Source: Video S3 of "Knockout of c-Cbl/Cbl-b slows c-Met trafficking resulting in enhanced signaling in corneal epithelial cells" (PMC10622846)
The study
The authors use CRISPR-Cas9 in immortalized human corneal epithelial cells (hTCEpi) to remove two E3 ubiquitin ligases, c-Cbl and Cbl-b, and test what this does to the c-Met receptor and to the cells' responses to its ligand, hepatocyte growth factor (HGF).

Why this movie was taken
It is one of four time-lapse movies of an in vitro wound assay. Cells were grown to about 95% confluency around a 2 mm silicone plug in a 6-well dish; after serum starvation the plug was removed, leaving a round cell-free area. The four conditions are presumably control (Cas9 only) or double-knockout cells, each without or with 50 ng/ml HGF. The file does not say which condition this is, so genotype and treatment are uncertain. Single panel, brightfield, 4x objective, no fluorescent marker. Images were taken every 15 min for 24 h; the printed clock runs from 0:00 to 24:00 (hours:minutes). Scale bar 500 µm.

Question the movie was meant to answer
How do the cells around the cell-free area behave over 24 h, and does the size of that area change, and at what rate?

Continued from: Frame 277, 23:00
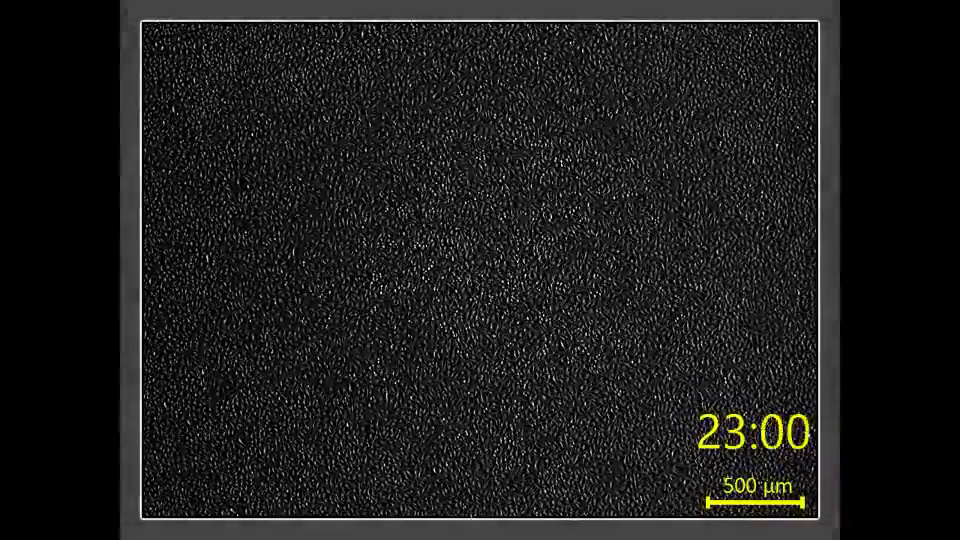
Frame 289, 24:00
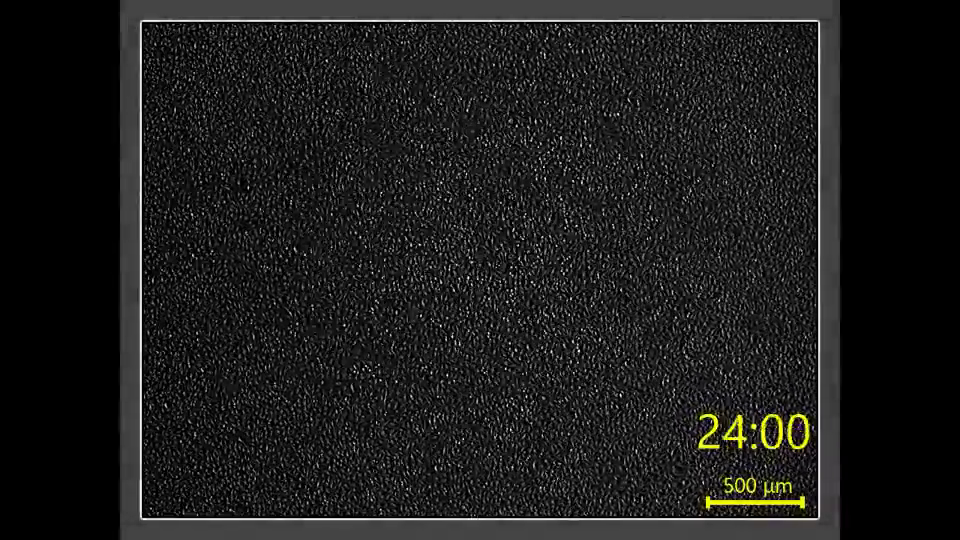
The cells keep the former gap fully covered and continue slow local reshuffling, with no new phase in this last hour. From one image to the next most cells keep their places, inside the former gap as well as around it, though the arrangement still changes over an hour. The more even density seen at 23:00 broadly holds, with small openings left of centre and along the upper side, and the former gap has a little over 90% of the sheet's density. Right of the former margin, a dim patch stays in place throughout the hour; flat, low-contrast cells probably occupy it.

Over 24 h, the whole sheet became mobile within about 1.5-2 h, cells then invaded at a little over 100 µm/h until the gap closed near 11:30, and afterwards they levelled their density and slowed. The slowing began in the surrounding sheet well before closure and reached the former gap last. This fits a strong but temporary motility signal, perhaps through c-Met, EGFR or both, with contact among neighbours adding later restraint. Cells still look separate, so barrier repair remains undemonstrated. Whether HGF or loss of the Cbl ligases set this pace can be judged only against the matched conditions.

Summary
Corneal epithelial cells close a gap mainly by crawling: a cell with a free edge extends Rac-driven lamellipodia on integrin adhesions toward open space, under signalling from receptors such as c-Met and EGFR. Here the cells kept a smooth margin around a gap of 2.1-2.2 mm at 0:00. Between 0:30 and 2:00 cells throughout the sheet, not only at the margin, began changing places. From about 1:45-2:00 cells left the margin as a loose population, shrinking the cell-free core to 1.4-1.6 mm at 4:15, 1.0-1.2 mm at 6:00 and 0.3-0.4 mm at 9:00. It closed by about 11:30-12:00. The visible sheet thinned by only about 15-20%, too little to supply all the invaders, so cells also came from beyond the view, from division, or both. The surrounding sheet calmed from about 8:00-9:00 and the former gap after about 14:00. Density evened out to a little over 90% of the sheet's by 24:00, while cell number in the view rose by roughly a tenth after closure. Cells still looked separate, so a sealed barrier is not shown. Junction weakening and the receptors responsible are inferred, not seen.

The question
The movie answers clearly how the area changes: it shrinks to nothing. After nearly 2 h of near-standstill (0:00, 1:30), the front advances at roughly 100-125 µm/h (4:15, 6:00, 9:00), and no cell-free core remains by 12:00. These rates are estimates from a ragged front. How the cells behave is answered partly: they invade as loosely associated individuals, reshuffle, then slow (17:00, 24:00), but single tracks, junctions and most divisions are not resolved. Among the study's four unlabelled movies this gap closes fastest. Video S1 follows a little later, also by scattering, whereas S2 and S4 advance much more slowly and still have open patches at 24:00. The two fast movies would fit HGF treatment, but one movie per condition without labels cannot assign genotype.

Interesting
First, the sheet became mobile everywhere at once, before the gap narrowed. In the other three movies, distant cells kept their arrangement better over the first 3 h. An edge signal should spread inward as a wave; a bath stimulus such as HGF should act everywhere. In MDCK cells HGF raises speed to a peak at about 2 h and the effect is largely gone by 12 h [PMC5379206], resembling this time course. I am fairly sure of the pattern, not its cause. ERK reporters with and without HGF or a c-Met inhibitor, in sheets with and without a gap, would test it.

Second, the sheet calmed while it was less dense than when it became mobile, so crowding alone does not explain the slowing. Fading receptor signalling or re-forming contacts could. This matters because Cbl ligases end c-Met signalling. Re-adding HGF at about 12 h, with phospho-Met measurements and E-cadherin and ZO-1 staining, would separate these.

Third, cell number rose after closure both inside and around the former gap. Division is likely, immigration from outside the view possible; I am moderately sure of the rise, since dense cells are hard to count at this magnification, and the other movies also gain cells. A sparse patch near the former left margin, clearest at 14:00, broke up by 17:00; later left-right differences were small and partly reflect dimmer illumination. Nuclear tracking with a proliferation blocker would separate crawling from division.

